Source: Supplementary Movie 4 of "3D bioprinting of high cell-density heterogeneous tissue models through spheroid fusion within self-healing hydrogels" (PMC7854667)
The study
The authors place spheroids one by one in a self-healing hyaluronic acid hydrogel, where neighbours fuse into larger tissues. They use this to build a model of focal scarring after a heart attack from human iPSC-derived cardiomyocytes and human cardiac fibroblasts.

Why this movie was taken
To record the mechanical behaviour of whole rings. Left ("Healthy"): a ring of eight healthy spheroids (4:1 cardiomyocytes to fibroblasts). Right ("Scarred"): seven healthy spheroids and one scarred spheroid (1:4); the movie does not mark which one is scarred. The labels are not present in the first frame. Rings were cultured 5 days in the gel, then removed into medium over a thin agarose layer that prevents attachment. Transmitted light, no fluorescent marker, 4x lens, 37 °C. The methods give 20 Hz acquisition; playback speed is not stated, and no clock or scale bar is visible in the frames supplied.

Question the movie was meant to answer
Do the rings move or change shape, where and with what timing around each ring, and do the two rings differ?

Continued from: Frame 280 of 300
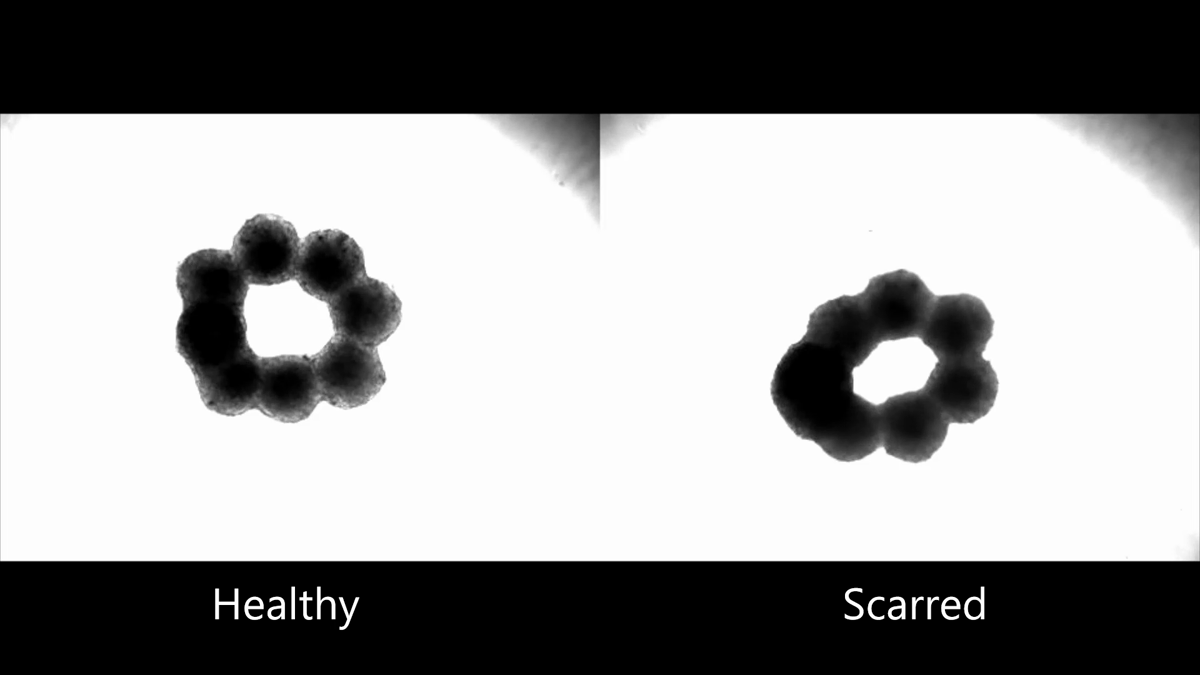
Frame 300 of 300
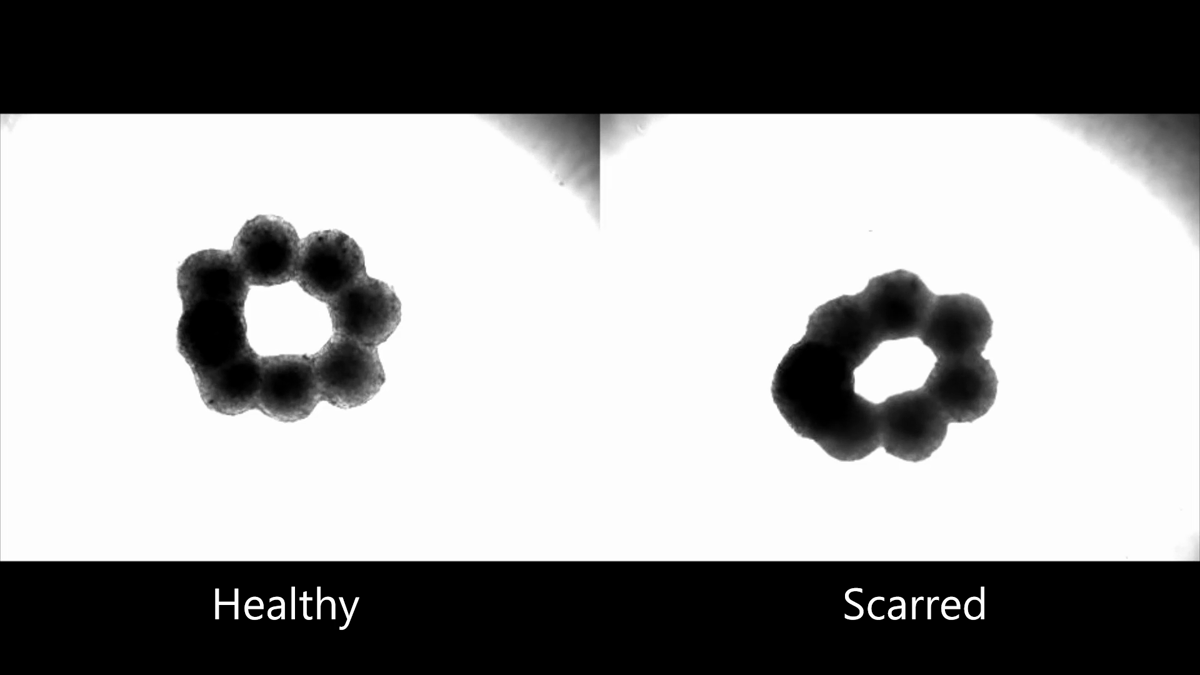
Both rings complete their sixth beat and end the movie at rest. The healthy ring peaks at frames 282 to 284, with its central hole about 5% larger, and is nearly settled by frame 291. The scarred ring, ahead throughout, starts to close at frame 282 and is nearly settled by frame 286. The outward phase again lasts about a quarter of a second at half height in both, long enough for calcium to rise and be cleared.

Overall, both rings beat regularly and as a whole. If a 20 Hz recording plays in real time, the healthy ring beats every 1.63 seconds and the scarred ring every 1.57 seconds. The scarred ring's hole opens by about 4% instead of 5%, its outline spreads by 0.9% instead of 1.3%, and its movement is concentrated on the opaque mass and the opposite and lower side. One fibroblast-rich unit therefore does not silence seven healthy ones, because excitation can reach them around the loop or start within them. The smaller and uneven movement would fit a passive, stiff segment, but ring shape, thickness and slight rocking are alternatives that transmitted light cannot exclude.

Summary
Each ring is fused heart tissue in which cardiomyocytes beat spontaneously, passing excitation through gap junctions, while fibroblasts and matrix supply passive tension. Both rings beat six times, and both widen at each beat. The healthy ring's beats start near frames 36, 84, 133, 181, 231 and 279; the scarred ring's near frames 40, 88, 135, 181, 229 and 277, after it finishes relaxing from an earlier beat at the start. Every third frame repeats, as if a 20 Hz recording were played in real time at 30 frames per second; on that reading the intervals are 1.63 seconds (37 per minute) and 1.57 seconds (38 per minute). In each beat the central hole opens and most outer margins move outward within about 0.1 seconds, stay so for about a quarter of a second at half height, then fall back with a slow tail. This time course marks the outward phase as systole. Both rings return to nearly the same shape each time.

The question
Both rings move and change shape, and they differ in size and pattern of movement more than in timing. The healthy ring's hole opens by about 5% in area and its outline spreads by 1.3%, fairly evenly around the loop. The scarred ring's hole opens by about 4% and its outline spreads by 0.9%; the opaque mass and the opposite and lower side swing outward, while the upper neighbour and the spheroid beyond hardly shift. Twitch duration is the same in both. The healthy ring's margins move within about one recorded image of each other. In the scarred ring the upper arc's inner edge moves slightly outward early and is then carried back, too small a change to read as conduction. At 20 Hz a delay under about 0.05 seconds cannot be seen; rates above 70 frames per second are advised for the upstroke (PMC5805275). The rings are not synchronised: the scarred ring trails by 0.2 seconds at first and leads by 0.1 seconds at the end. With one ring per condition and an unmarked scar, the movie cannot show that scarring caused the difference.

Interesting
The holes open during contraction, although shortening along the loop should close them. The projected tissue area also rises slightly, so the tissue probably thins along the viewing axis: cells may shorten through the spheroids' depth, or a buckled ring may flatten. The direction is secure; the mechanism is a guess. Side-view or fast volumetric imaging with sarcomere staining would test it.

The scarred ring beats as a unit despite its fibroblast-rich spheroid. In the study's calcium recording of such tissue (Supplementary Movie 5), the scarred spheroid shows no visible calcium rise while healthy neighbours on both sides fire in the same beat, slightly apart in time. A quiet segment in a loop that otherwise beats is thus plausible here too, with excitation going around it. Confidence that the scar is silent in this ring is low; calcium imaging of this whole ring, before and after cutting the loop opposite the scar, would test the route.

The scarred ring's upper arc hardly moves. It could be a stiff or passive stretch, or the loose ring may rock as it beats. Confidence is low. Labelling the fibroblasts, tracking surface markers and measuring replicate rings, including rings with a passive, non-fibrotic unit, would separate these.

